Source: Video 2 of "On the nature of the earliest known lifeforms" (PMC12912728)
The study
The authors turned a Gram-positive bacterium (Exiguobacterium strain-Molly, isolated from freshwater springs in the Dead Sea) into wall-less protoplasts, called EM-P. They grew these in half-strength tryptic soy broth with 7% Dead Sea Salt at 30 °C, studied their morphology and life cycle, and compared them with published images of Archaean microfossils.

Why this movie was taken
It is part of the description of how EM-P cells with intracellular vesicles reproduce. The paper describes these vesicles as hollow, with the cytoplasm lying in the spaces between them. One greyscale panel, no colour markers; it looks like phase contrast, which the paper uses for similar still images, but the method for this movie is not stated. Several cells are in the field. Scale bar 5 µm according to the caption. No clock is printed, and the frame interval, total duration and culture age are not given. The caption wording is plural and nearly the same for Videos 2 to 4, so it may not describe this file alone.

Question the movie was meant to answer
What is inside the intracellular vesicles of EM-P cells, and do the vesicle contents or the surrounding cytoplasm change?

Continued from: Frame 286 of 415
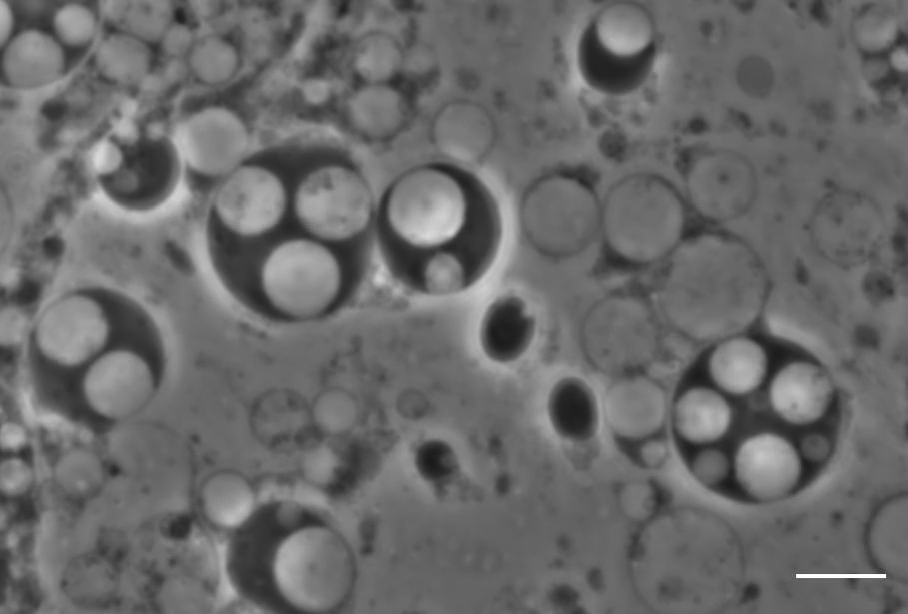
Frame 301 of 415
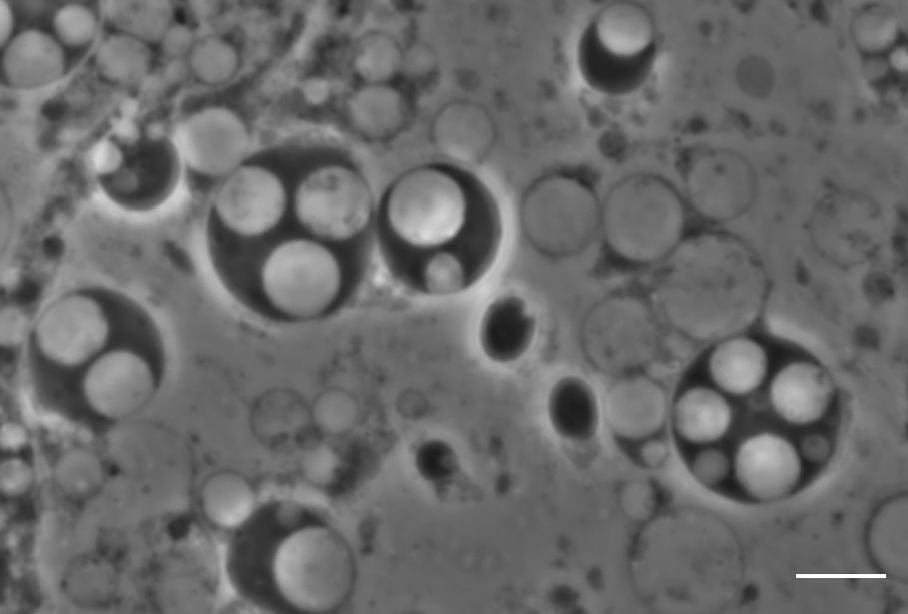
The contents of both the intracellular vesicles and the outer pale spheres keep diffusing, and the largest pale sphere now adds better evidence of several mobile bodies. Faint specks come into view across its outline late in the interval and rearrange by the end, while its rim beads barely move. Multiple specks within one outline make a lone particle drifting past less likely, though some could lie on the membrane above or below focus.

In the most vesiculated cell's speckled vesicle, the low speck makes small moves toward mid-lumen and is then lost, probably by leaving focus, while others remain near the outer edge. That again fits partial, reversible retention. The particle in the uppermost pale sphere drifts about half a micrometre back toward the membrane, within its earlier range.

Specks in the isolated sphere gather into a loose cluster, so far no different from earlier transient groupings. The dense cytoplasm and vesicle outlines stay unchanged, with no budding or release.

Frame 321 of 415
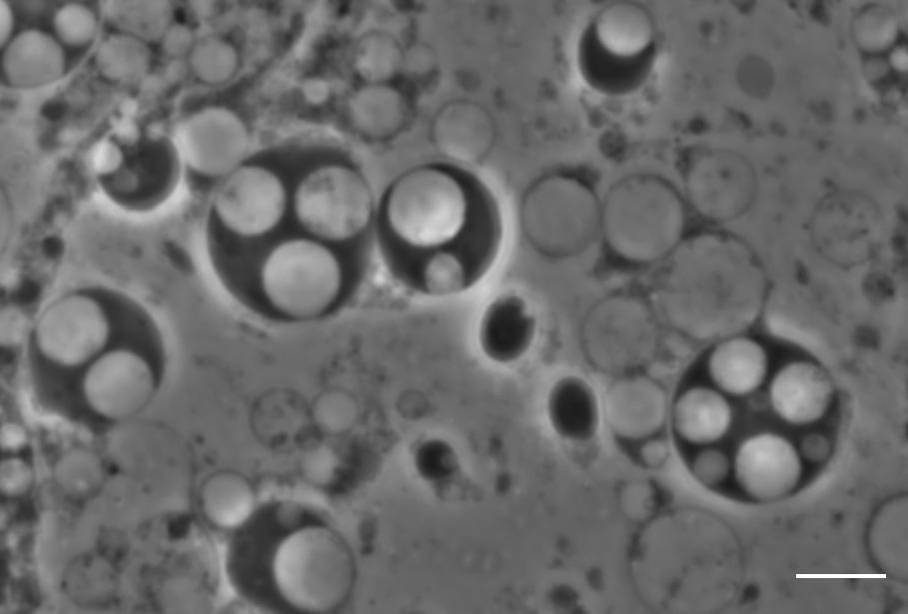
The faint specks in the largest pale sphere keep rearranging within its outline, strengthening the view that it holds several mobile bodies. Two are distinct near its middle early on, then the group blurs into weak central shading by the end, most likely because the bodies drift out of focus. The rim beads hardly move, so free and membrane-held material appear to coexist there.

In the isolated sphere, the loose cluster draws out within one image into a thin curved line, then gathers near the rim and spreads into scattered specks and a short row. A curved line also came and went around frame 186, so weakly linked particles or a flexible strand are possible as well as chance alignment; either way it was not a lasting structure. The particle in the uppermost pale sphere wanders only a few tenths of a micrometre, staying off the membrane.

In the most vesiculated cell's speckled vesicle, the specks near the outer edge are clearest early and fainter later, but still favour that side. Vesicle outlines and dense cytoplasm do not change, so the contents move without visible budding, release or cytoplasmic loss.

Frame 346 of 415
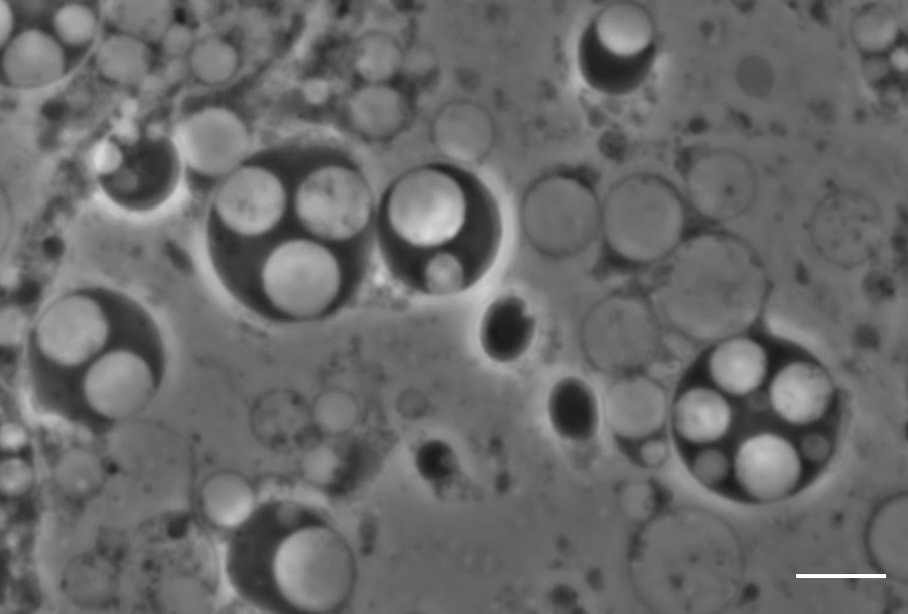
The vesicle and sphere contents keep diffusing in three dimensions, and the EM-P cells show no reproductive step. In the three-vesicle cell, the upper vesicle farther from the neighbouring cell starts with few clear specks and ends with several across its middle, while the lower vesicle stays nearly clear. The specks probably drifted into focus, since the surrounding cytoplasm sheds nothing visible into the lumen. The continued difference between lumens still favours separate compartments.

In the smaller pale sphere below the largest one, a distinct dark speck appears midway, then is lost by the end. Several specks become visible in the largest sphere and fade again, as expected of mobile bodies passing through focus. The particle in the uppermost sphere travels almost 1 µm across the lumen, passing close to the sphere's centre to its other side, which a tether to the nearby membrane would hardly allow.

Vesicle outlines and dense cytoplasm remain unchanged, so the movement still needs no explanation beyond passive diffusion, though this does not show whether the particles are living.

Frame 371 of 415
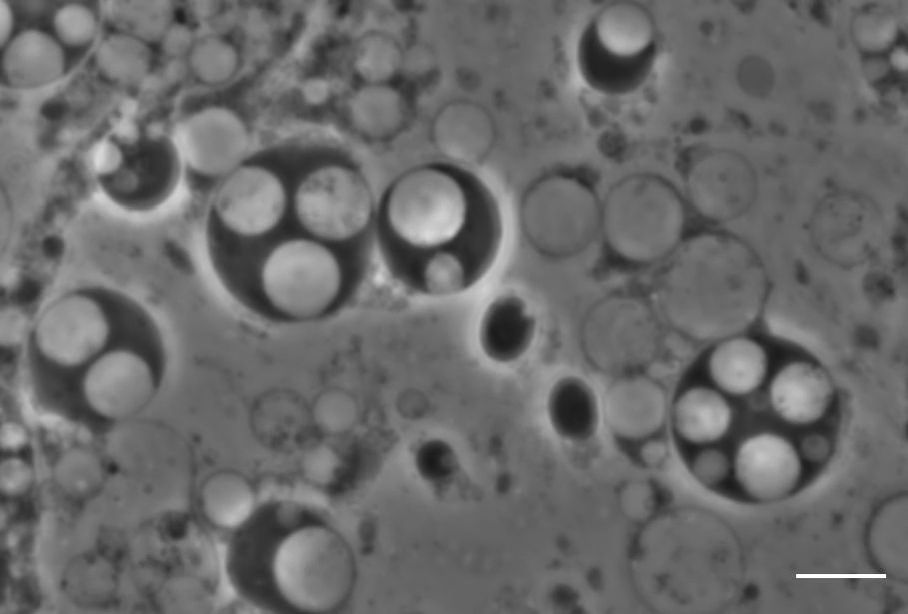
The intracellular vesicles keep reshuffling the same kind of contents, with no sign that the EM-P cells add to them. In the three-vesicle cell, the specks across the middle of the upper vesicle farther from the neighbouring cell grow faint midway, then a distinct one appears near its outer side. The other upper vesicle starts with scattered specks and ends with a darker group in its upper half, a grouping that has formed and dispersed there before. Such reversals fit diffusion through focus, perhaps with weak stickiness, better than growth or steady delivery from the cytoplasm. The lower vesicle stays nearly clear.

In the most vesiculated cell's speckled vesicle, a dark speck is visible away from the outer edge from early on and ends near the membrane facing the cell's interior, while smaller ones remain toward the outer edge, so retention there still looks partial. The particle in the uppermost pale sphere first shifts toward the membrane, then wanders back across the lumen, ending about 0.85 µm from its starting point and so faint that it is probably leaving focus. Vesicle outlines and dense cytoplasm hold steady, without budding or release.

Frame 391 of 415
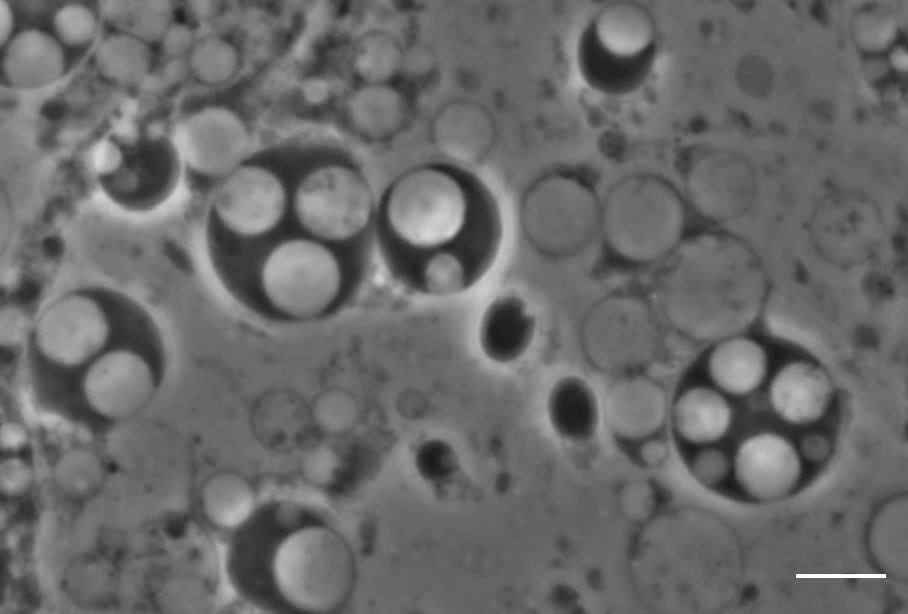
A sparsely loaded vesicle shows a single particle especially clearly, so some lumens in EM-P cells that look clear simply carry few bodies. In the lower vesicle of the cell with two equal vesicles, a faint speck becomes visible about midway, and by the end a more distinct one lies roughly 0.7 µm away, if it is the same particle. A speck of this kind has come and gone there since the first frames, roaming most of the lumen, so diffusion through focus explains this best; the adjoining cytoplasm shows no bud or gap.

In the three-vesicle cell, the darker group in the upper vesicle nearest the neighbour persists while its specks rearrange, compatible with weak stickiness, and the lower vesicle stays nearly clear. The dark particle in the uppermost pale sphere drops out of view. In the speckled sphere below the three-vesicle cell, inner specks shift while the dark material along its edge stays in place, again suggesting free and membrane-held material together. Vesicle outlines and dense cytoplasm do not visibly change, with no budding or release.

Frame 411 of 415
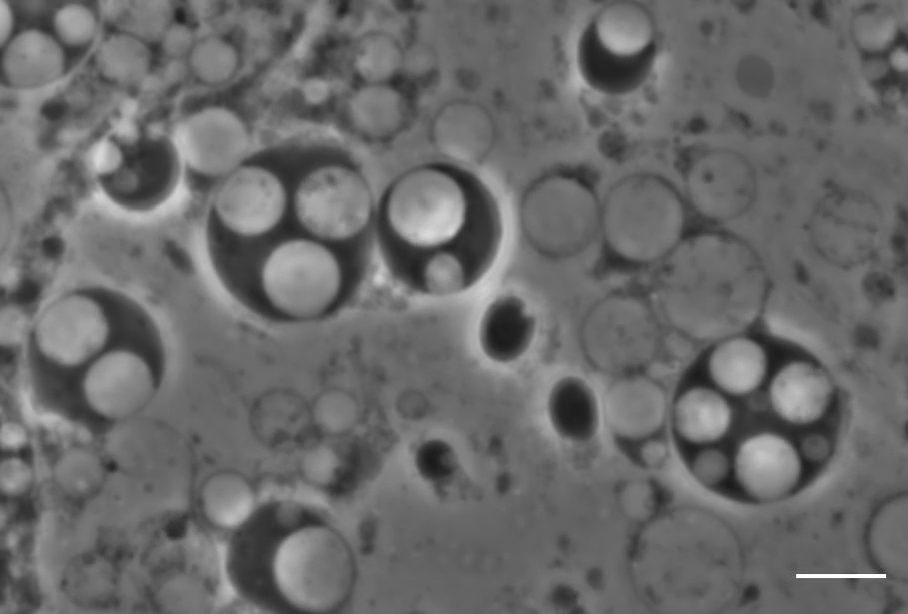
The particles still move through closed, fluid compartments, and returning particles show why a clear lumen need not be empty. In the uppermost pale sphere beside the most vesiculated cell, the dark particle is absent at first, reappears after a few frames, drifts toward the membrane, then moves back inward by about 0.7 µm. If it is the same body, it had only left focus. That cell's top vesicle likewise shows a small speck a little off the lumen's centre midway, then loses it.

In the isolated sphere, a compact cluster opens into a bent row that changes shape and ends as a thin line across the sphere. Curved lines also appeared there near frames 186 and 306 and did not last. Their recurrence makes weakly linked particles or a flexible strand of membrane more plausible; chance alignment remains possible.

The dense cytoplasm and vesicle outlines are unchanged. So far, the movie shows mobile vesicle contents but not their origin, viability or release, so it cannot by itself show that they are daughter cells.

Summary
An EM-P cell has no wall, so its membrane encloses dense cytoplasm, here squeezed between round, probably tense vesicles with dilute lumens. From frame 1, some of these lumens, and many pale spheres outside the cells, hold small dark particles that jitter, reverse, regroup and pass through focus. For particles that can be followed singly (lower vesicle of the cell with two equal vesicles, top vesicle of the most vesiculated cell, uppermost pale sphere), mean squared displacement grows roughly in proportion to elapsed images and then flattens, as expected of Brownian motion in a closed compartment. The half-micrometre particle in the uppermost sphere is near the membrane around frames 111–161, moves inward by 221, crosses near the centre by 346, is lost around 376–391 and is back by 396. Meanwhile the dark cytoplasmic areas change by less than 2% and vesicle radii by about 1%. No budding, fusion, release or lysis is visible; in the study's Video 5, where cells lyse, dark area falls by nearly 40%, so a loss on that scale would show. Each image is held for five frames, leaving 83 distinct images over an unknown time. If the half-micrometre particle diffuses as in water, the clip may span only seconds; a thicker fluid would make it longer.

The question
The movie answers it partly. Some intracellular vesicles contain small, mobile particles in fluid: compare the three-vesicle cell's upper vesicles and the most vesiculated cell's speckled vesicle in frames 1, 126, 221, 321 and 411. Even a clear-looking vesicle can hold one (cell with two equal vesicles, throughout). The surrounding cytoplasm does not visibly change. The positions of the contents change, but accumulation is not seen, and focus drift makes counts unreliable. Any gain of particles or loss of cytoplasm must come from comparing different cells or times: dark area also stays nearly constant within Videos 3 and 4. Earlier work on EM-P reports daughter cells that bud into such vesicles, detach and become mobile [PMC10963365], so these particles could be daughter cells, but this movie shows neither their entry nor whether they live.

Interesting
Vesicles within one cell carry unequal loads: the three-vesicle cell's upper lumens are speckled and its lower one nearly clear, with at most a very faint speck. They may be sealed and differ in origin or age. I am confident of the difference, less of the cause. Photobleaching a lumen dye in one vesicle would test for connections, and z-stacks would give true counts.

In the most vesiculated cell's speckled vesicle, dark specks stay almost entirely in the outward-facing half until about frame 200; the darkest then spends most of its time in the inward half, while a few small ones remain at the outer edge. Weak, reversible membrane binding of some particles could explain this, as could crowding. Confidence is moderate. Particle tracking with a membrane dye, repeated after rotating the sample to test settling, would separate these.

The isolated sphere's specks form curved lines near frames 186 and 306 and again at 396–411. This could be linked particles, a membrane strand or chance alignment; EM-P is reported to form strings of daughter cells inside vesicles [PMC10963365], but nothing here identifies one. Confidence is low. Faster imaging with membrane, DNA and viability dyes would help.

